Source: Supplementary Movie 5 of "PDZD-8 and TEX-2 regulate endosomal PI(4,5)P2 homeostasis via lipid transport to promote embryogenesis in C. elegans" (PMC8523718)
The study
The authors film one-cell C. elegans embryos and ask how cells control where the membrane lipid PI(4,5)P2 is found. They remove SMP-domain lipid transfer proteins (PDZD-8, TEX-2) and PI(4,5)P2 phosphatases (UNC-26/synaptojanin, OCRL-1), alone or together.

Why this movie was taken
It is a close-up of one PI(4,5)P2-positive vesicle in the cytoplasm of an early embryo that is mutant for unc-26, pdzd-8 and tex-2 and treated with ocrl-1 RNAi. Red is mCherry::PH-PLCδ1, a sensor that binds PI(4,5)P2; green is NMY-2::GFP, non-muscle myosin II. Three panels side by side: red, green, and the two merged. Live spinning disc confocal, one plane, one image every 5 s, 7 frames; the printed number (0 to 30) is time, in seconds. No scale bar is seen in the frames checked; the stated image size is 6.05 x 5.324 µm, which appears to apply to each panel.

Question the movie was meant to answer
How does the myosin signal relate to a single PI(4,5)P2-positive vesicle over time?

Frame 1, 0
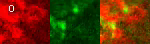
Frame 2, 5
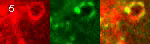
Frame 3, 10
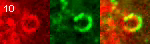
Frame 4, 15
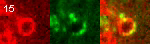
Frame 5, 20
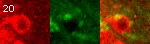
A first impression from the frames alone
One rapid myosin pulse on a membrane that keeps its PI(4,5)P2. Seen: NMY-2 is absent along the faint ring at 0 s apart from a nearby focus, forms a broken shell at 5 s, peaks at 10 s, is partial at 15 s, and is nearly gone by 20-25 s. The sensor ring persists and looks crispest at 30 s. Established: cortical RhoA and myosin pulse on a timescale of tens of seconds in the zygote. Inference: an internal vesicle with cortex-like lipid may run an excitable contractile cycle of its own, with lipid as a permissive factor and a faster activator-inhibitor pair setting the timing. This would make it a cortex of a few square micrometres, useful for asking how small a membrane can pulse. Only one rise and fall is seen, so recurrence is unknown.

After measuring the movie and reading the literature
Brief myosin coat on a lipid-marked internal vesicle
In one mutant worm embryo, a vesicle carrying a plasma-membrane lipid wears a partial myosin coat for about 10-15 seconds and then loses it while keeping the lipid, as the paper itself reports; no tracked vesicle was seen to be coated twice.

What the claim needs and lacks comes first. An excitable cycle on the vesicle needs RhoA or actin rising before myosin, and ideally recurrence. The first cannot be tested: there is no such channel. The second was tested and came out against: in the parent embryo, 0 of 30 tracked PI(4,5)P2 rings were coated twice, and all 4 tracks lasting 55 s or more stayed bare. Those four are late, when coats were rare in this embryo, so a single excitable firing is not excluded.

What is seen is narrower. On one vesicle in one embryo, rim myosin goes 58, 123, 139, 103, 56, 36, 21 over 0-30 s while the lipid sensor does not fall. The clip is a crop of Supplementary Movie 4, and there the same vesicle has a rim/cytoplasm ratio of 2.29 at 10 s and about 1.0 from 35 to 45 s, with flat cytoplasmic GFP. Loss of the coat is therefore real and not bleaching or focus. The rise is not secure: the lipid ring is faint at 0 s and not clear before, and the detector found no complete bare-coated-bare track (0 of 30). The coat also does not cover the whole rim; it is C-shaped and splits at 15 s.

Coats are uncommon: 13 of 414 ring detections, and 2 of 30 tracks, one of these probably attached puncta. The detector also misses some: by eye, a second isolated vesicle goes from ring to crescent to foci over 20-35 s. That sequence fits a coat that opens and gathers to one side as well as a timed pulse. No independent embryo was tested, and the control embryo gave no measurable rings.

The best account is a transient myosin coat on a membrane whose lipid does not hold it. What starts and ends it is unknown: excitability, coat rupture and endosome maturation remain open.

The source paper already says this: association 'often transient, generally lasting only ~10 s', with these same frames as Fig. 4e. Supplementary Figs 4 and 8 add no myosin time course. Fly cells with PI(4,5)P2 vacuoles recruit Rho1, anillin and myosin, and the normal zygote cortex pulses near 30 s. Only the untested excitable reading is left as new, so the score is low.

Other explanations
1) Focus. Against, for the loss: red gets brighter and crisper as green vanishes. For, on the onset: red is faint at 0 s. Accounts for the loss 0.05; for part of the rise 0.5.
2) One-off coat that opens and gathers to one side, not a timed pulse. For: C-shape at 10 s, patch plus arc at 15 s, off-rim green streaks at 20-25 s; a second vesicle, index 110-117, goes ring, crescent, foci; 2 vesicles by eye, 1 embryo. Against: the arc travelled roughly with the vesicle at 10-15 s (r=0.92, shift -6,+4 px against -4,+3), and the match of the 20 s streak is poor (r=0.39), so a coat left behind is not shown. 0.35.
3) Myosin puncta crowding round the vesicle. For: puncta are abundant; the vesicle at index 122-130 carries blobs, so the automatic coat count is inflated. Against: curved shell following the red rim, coverage above the 99th percentile of random rings. 0.07.
4) Endosome maturation: coat on a young stage only. For: RAB-5 lasts only ~15 s on such vesicles (Supplementary Fig. 8d). Not tested with myosin. 0.2.
5) Bleaching or display scaling: cytoplasmic GFP flat at 55-59. Below 0.02.

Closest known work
Nearest: PMC8523718 (opened) reports the observation itself. What is left as new is only the untested excitable-cycle reading, and a by-eye ring-to-crescent sequence on two vesicles.
PMC5354522 (opened, passages): zygote cortical myosin pulses with a time constant near 30 s, with a RhoA oscillator needing ECT-2. Same cell and myosin; differs in being plasma-membrane cortex with recurrence shown.
PMC6408333 (opened, passages): loss of IPIP27 or OCRL in fly cells gives PI(4,5)P2 vacuoles that recruit actin and Rho1; anillin and myosin light chain shown on IPIP27-depleted vacuoles. Differs in 12 min sampling, so brief coats would be missed.
PMC4359923 (not opened, abstract): actomyosin coats contract on fused secretory vesicles.
PMC5056443 (not opened, abstract): actin cycles on and off mitochondria.

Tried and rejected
Recurrence: 30 tracks of 4 or more frames, 0 coated twice; of 11 lasting 30 s or more, 9 never coated; of 4 lasting 55 s or more, 4 never coated. Full rise and fall inside one automatic track: 0 of 30. Coat left behind in the lab frame: not supported at 10-15 s, inconclusive at 15-20 s. Ring contraction: none resolved. Coated rings having weaker PI(4,5)P2: no consistent direction across time bins. Control half of Movie 4: the same detector found 0 rings (structures too small), so absence of coats there means nothing. Detector check: it does find the known coat (index 97-99), but missed the ring at index 96 and missed the index 110-112 coat that is visible by eye, so counts are lower bounds; in the dense cluster it may also count adjacent puncta as coats. The excitable-RhoA zygote paper was not returned by two searches and is not relied on.

